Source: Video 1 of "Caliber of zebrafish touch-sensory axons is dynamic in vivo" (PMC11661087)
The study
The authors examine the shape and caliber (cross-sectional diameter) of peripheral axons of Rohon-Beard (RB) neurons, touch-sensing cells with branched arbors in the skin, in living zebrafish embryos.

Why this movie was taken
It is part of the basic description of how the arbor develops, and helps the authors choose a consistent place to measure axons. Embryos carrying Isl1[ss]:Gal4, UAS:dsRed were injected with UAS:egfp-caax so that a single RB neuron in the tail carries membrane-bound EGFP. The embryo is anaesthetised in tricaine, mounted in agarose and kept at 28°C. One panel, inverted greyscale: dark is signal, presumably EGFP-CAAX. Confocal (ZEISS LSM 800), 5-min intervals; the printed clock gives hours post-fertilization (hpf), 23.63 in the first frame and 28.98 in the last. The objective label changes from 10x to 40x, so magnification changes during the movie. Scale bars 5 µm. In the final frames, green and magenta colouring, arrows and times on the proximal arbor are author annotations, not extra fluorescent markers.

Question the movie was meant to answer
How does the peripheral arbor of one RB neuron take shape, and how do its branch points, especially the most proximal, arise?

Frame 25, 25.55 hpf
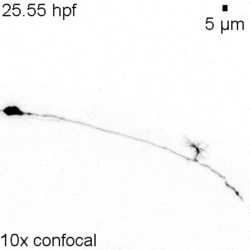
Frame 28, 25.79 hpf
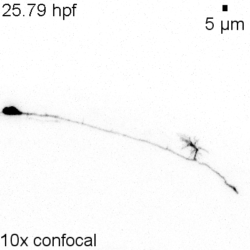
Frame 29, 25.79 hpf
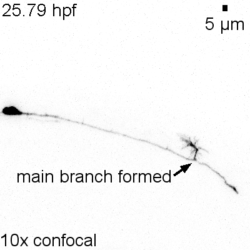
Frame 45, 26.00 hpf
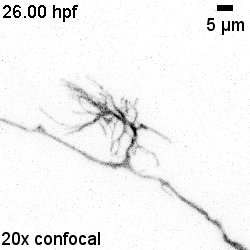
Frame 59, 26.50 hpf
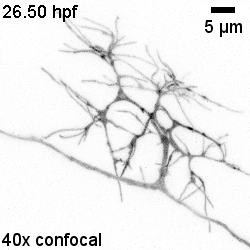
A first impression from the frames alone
The pioneer tip is abandoned and a lateral branch takes over as the main axon. Seen: the original tip stalls once the side branch consolidates. Its end later comes into view only about 15–18 µm past the junction with a terminal bulb, while the branch builds the whole visible arbor. The authors' final tracing follows the stalk as the main path. Inference: the main branch point is being converted into a bend, so a neuron seen only at the end would appear to have an axon that simply turned, and its most proximal branch would be a later one. This matters for choosing a consistent place to measure caliber.

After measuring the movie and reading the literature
Spinal axon tip retreats after skin branch forms
In one touch neuron of a fish embryo, the axon that first grew tailward stops and its visible end pulls back about 40 µm towards the point where a side branch left it; that side branch is most likely the neuron's normal skin axon rather than a replacement for a lost one.

The movie follows one Rohon-Beard touch neuron in the tail; every claim here rests on that 1 cell. Two tests I would want cannot be run: a z-stack with the spinal cord outlined, and the same measurement in other neurons.

The first reader saw the original axon tip stall while a side branch built the arbor, and inferred that the branch takes over as main axon and the junction becomes a bend.

The seen part holds. The axon reaches about 55-62 µm beyond the junction by 24.8-25.5 hpf; its faintest tip is sometimes clipped by the image edge, so when it began to slow is uncertain. After about 25.5 hpf, with the side branch consolidated, the end draws back: 52-53 at 25.8, about 42 at 26.42 with a bulb at 34-36, about 25 at 28.25, 17 at 28.66 and 14 µm at 28.98 hpf. The 28.25 hpf value comes from the source's Fig 1C, which is wider than the movie and shows blank field past the end. Contrast falls to near background past the tip in frames 87-89, while the same scan follows the axon throughout frames 59-85. The last three frames show no further shortening. Retraction is the simplest reading; an axon diving out of focus is not fully excluded.

The interpretation fails on anatomy. RB neurons have central axons in the cord and one peripheral axon to the skin, and in 60% of 47 cells the latter branches from a central axon (PMC3121664). The source captions this branch as growing out of the spinal cord and defines the primary segment as the one leaving the cord. Fig 1D shows such a stalk on a deeper, blurred axon, and in the movie skin branches cross the distal axon without joining it. So the 'pioneer' is very probably the descending central axon, and the 'takeover' is ordinary peripheral axon formation. The junction is still three-way at the end. The caliber site is the first branch on the stalk, tracked back to its formation, and is not threatened. One fact sits awkwardly: the collateral arises roughly 180 µm from the soma, against a published mean of 10.7 µm.

What remains is modest. A descending central axon withdraws as the peripheral arbor expands, shown but not discussed in Fig 1C, and at odds with the statement that central axons grow without substantial pausing or retracting. Why is untested: the end of the cord, short tail axons, diversion of growth (compatible with) or imaging damage could each explain it. Movies 2 and 3 cannot test it. The authors' other nine time lapses could.

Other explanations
(a) First reader: an abandoned pioneer is replaced by a collateral and the junction becomes a bend. About 4%. For: the distal part does shorten. Against: RB anatomy, the caption, and a three-way junction with about 14 µm beyond it at the end. Even full loss of the stump would not move the caliber site, which is the first branch on the stalk.
(b) The end is only apparent (dives out of the z-range or dims). About 12%. Against: stepwise shortening in four views (52, 42, 25, 14 µm), a bulb, and blank field past the end in the wider 28.25 hpf panel. Not excluded without the stack.
(c) Tissue movement shortens the apparent distance. Under 10%. Drift between frames 82 and 90 is at most 2 px (a known test shift was recovered), but local deformation is not measured.
Causes of retraction, all untested: (d) caudal end of the cord or naturally short tail axons, about 35%; Fig 1B shows a long rostral and only a short, faint caudal axon (one other cell). (e) Growth diverted to the peripheral axon, about 25%; blocking LIM-HD activity inhibits peripheral and speeds central growth. (f) Imaging or mounting damage, about 15%; the arbor of the same cell stays vigorous, but there is no unimaged control. The remainder is unassigned.

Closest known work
Nearest, opened: PMC3121664. Same: central axons first; peripheral axon a collateral of a central axon in 60% of 47 cells, including off the descending one (Fig 2B). Differs: younger neurons; origin near the soma; states that central axons grow 'steadily, without substantial pausing or retracting'; only supernumerary peripheral neurites retract. Left as new: withdrawal of one descending central axon, and a very distant collateral.
PMC9596160 (opened by keyword): peripheral branch initiation and loss in wild type and klc4 mutants; repeats that the peripheral axon usually branches from the central axon near the soma. No central-axon retraction in the passages returned.
PMC12114523 (opened by keyword): published version of the source.
Older closed-access RB papers were not readable here.

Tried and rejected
Drift correction in a check gave zero shift although the anatomy moves: the fixed '40x confocal' label lay in the analysed area. A rerun stopped on a software error. A check, with labels excluded and a known shift recovered as control, gave at most 2 px drift. My earlier statement that the stall coincides with collateral formation was weakened by a check: the faint tip is edge-limited and still far out until 25.47 hpf. The box drawn at 10x (about 61 px) does not match the 20x field (about 78 µm), so it was not used for scale. Frames 29-44, 51-58 and 91-98 are annotated stills and were not counted.

